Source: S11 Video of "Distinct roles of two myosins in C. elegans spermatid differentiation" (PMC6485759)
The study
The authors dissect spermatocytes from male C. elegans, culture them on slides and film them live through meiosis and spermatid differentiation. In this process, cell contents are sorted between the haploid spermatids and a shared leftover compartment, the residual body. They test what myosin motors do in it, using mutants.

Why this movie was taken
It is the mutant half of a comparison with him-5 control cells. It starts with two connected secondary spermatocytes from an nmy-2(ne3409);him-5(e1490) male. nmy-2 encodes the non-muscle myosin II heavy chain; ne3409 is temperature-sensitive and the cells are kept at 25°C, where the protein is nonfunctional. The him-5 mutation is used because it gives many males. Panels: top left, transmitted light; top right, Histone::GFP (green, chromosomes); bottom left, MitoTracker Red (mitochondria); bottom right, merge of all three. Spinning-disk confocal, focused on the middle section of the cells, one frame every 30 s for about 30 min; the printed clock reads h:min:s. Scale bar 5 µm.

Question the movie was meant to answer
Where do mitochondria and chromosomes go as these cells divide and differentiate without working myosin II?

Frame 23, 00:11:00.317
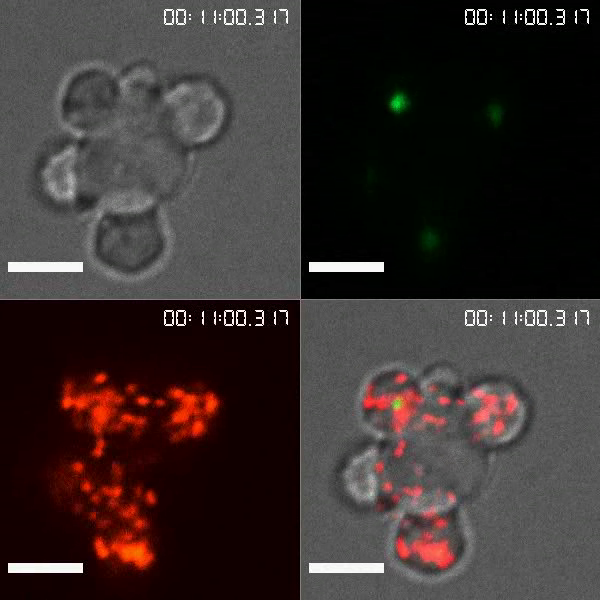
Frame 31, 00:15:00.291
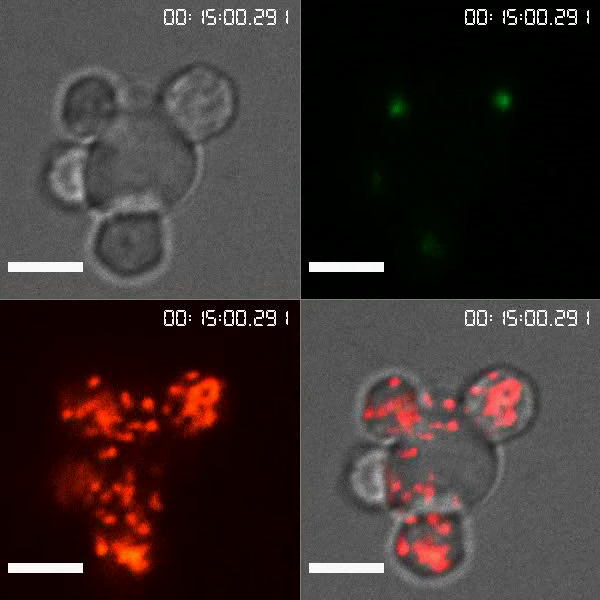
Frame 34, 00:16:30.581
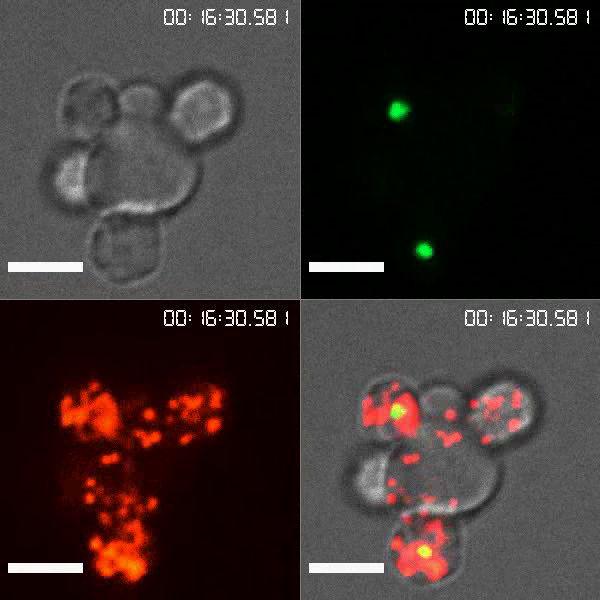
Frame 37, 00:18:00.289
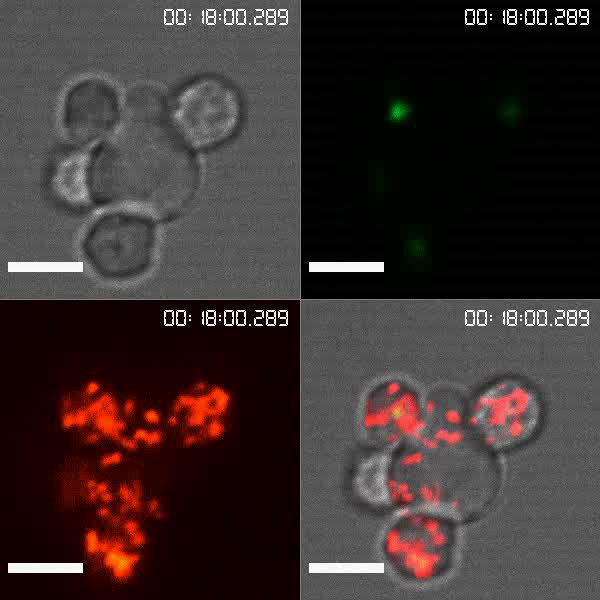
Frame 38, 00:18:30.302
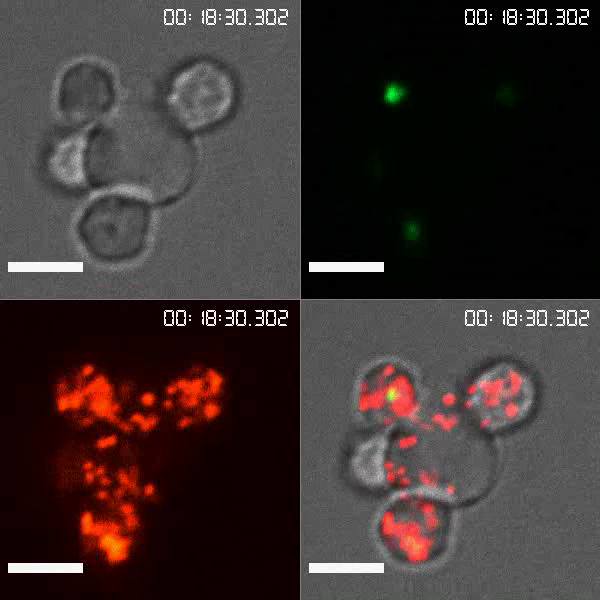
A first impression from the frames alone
The bleb reopens and merges while neighbouring bud necks stay narrow, so the bud necks must be stabilized without NMY-2. The chromatin-free bleb grows from the same central body as the buds, is at first similarly rounded with a constricted base, then widens and blends into the residual body by about 25:00. All four buds keep distinct narrow bases over the same time. The bleb acts as an internal control: where nothing holds the neck, surface tension reabsorbs the protrusion. Bud necks therefore probably contain a structure that resists reopening. Myosin VI or an actin ring is a candidate, since SPE-15 gathers at bud bases in another nmy-2 movie of the study. Necks that are already closed would explain it too.

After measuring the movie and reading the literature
A side bulge merges while sperm buds stay
In one worm sperm-forming cell pair lacking working myosin II, a bulge without a nucleus between two sperm buds melts back into the leftover cell body while four buds stay distinct, but the bulge is probably part of that body rather than a failed bud, and the authors already showed that closing the bud necks needs myosin VI, not myosin II.

The tests that would decide this cannot be run on this movie: it images neither the neck proteins nor a marker showing whether the necks are open. The nearest substitute, SPE-15 at the base of merging lobes in another myosin II mutant movie, came out mixed.

When these cells divide, no furrow forms between the separated chromosome sets; four sperm buds grow from a common body that becomes the residual body. In one cell of this pair a bulge without chromatin rises between two sister buds. It is visible by about frame 20, rounded until about frame 37, and smoothly part of the residual body by about frame 50. All four buds remain distinct. That much holds.

The comparison of necks is weaker. The bulge's apparent neck is the gap between its neighbouring buds, which widens from about 3-3.5 to 5.0 µm as they move apart. Focus jumps at frames 34-40 create part of the opening. Two of four buds have broad bases, one about 4 µm wide until frame 38 before it peels away. The bulge carries mitochondria like the cytoplasm beside it.

Merging lobes recur in both other single-mutant movies and in supplementary stills: five of eight cells by eye, so frequent but not constant. In the SPE-15 movie, five sampled bud-base spots read 174-248 and two lobe caps 1-48. One lobe base stayed at the level of the body interior, but the other rose from 27 to 108 as it merged. That second result speaks against a simple rule that a lobe opens because it lacks the ring, unless an out-of-plane bud contributes. In the control, a two-lobed residual body also rounds up, so absorbing lobes is normal for it.

My reading, about 70%, is that the bulge is residual-body cytoplasm at the unfurrowed equator and not a failed bud. It is a poor internal control. The first reader's conclusion, that bud necks are held without NMY-2, is supported by the authors' own experiments and not by this bulge: SPE-15 gathers at bud bases in nmy-2 cells; cortical actin closes at 23 of 24 nmy-2 connections but 0 of 36 in spe-15, whose spermatids retract; and SPE-15 with actin forms a contracting, detergent-resistant ring in control cells. Their model draws it at nmy-2 necks.

Figure 3A appears to show this very bulge at 8:30 and 16:30, unmarked. What is left as new is only its description; its cause is untested.

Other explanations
1) Internal control as first proposed: a bud-like protrusion reopens because nothing holds its neck (about 15%). For: upper S9 lobe base low in SPE-15; lobe caps low. Against: the S11 bulge was never shown to have a constricted ring, 2 of 4 buds had wider bases, and 1 of 2 S9 lobe bases gained SPE-15 while merging.
2) Focus artefact as the whole explanation (about 10%). For: jumps at frames 34-40. Against: steady widening at frames 40-52 and merging lobes in DIC in S6 and S9.
3) A separate anucleate cytoplast fused back (about 5%). For: dark line across the base at frames 27-37. Against: mitochondria straddle it and focus explains it.
4) Not exclusive: some buds were already sealed by frame 51, so need no stabiliser (about 50%). For: the lower bud peels off at frames 42-60. Against: in Fig 4B nmy-2 rings are open or closing at 9-19 min and closed by 36 min, on another clock. It cannot be settled in S11.

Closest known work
PMC6485759 (source, opened): same process; already shows that neck closure without NMY-2 depends on SPE-15/actin and that buds retract without SPE-15; pictures this lobe (Fig 3A, S2D) but does not discuss it. What is left as new is only the description of the side lobe and its merging. PMC8021524 (opened): review restating SPE-15/actin ring constriction; no bulges in passages read. PMC11040104 (opened): SPE-15 expression and cytokinetic role; no bulges in passages read. PMC4328143 and PMC8654997 (not opened, abstract openings): cortical contractility in other cells.

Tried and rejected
Horizontal kymographs and a base-line dip measure for the bulge neck: focus steps and noise dominate and the dip shows no clear trend. First close-up cropped too low, replaced by a check. S9 shape values before frame 60 not used: the two cells are still joining and the mask is loose. In S9 solidity later dips again (0.90 at frames 130 and 145), so rounding is not monotonic. In a check some upper-lobe end points missed the bright spot (32-115), so only the middle values are used. Global shifts below about 2.2 px do not explain the widening. Bud bases and lobe counts were read by eye.

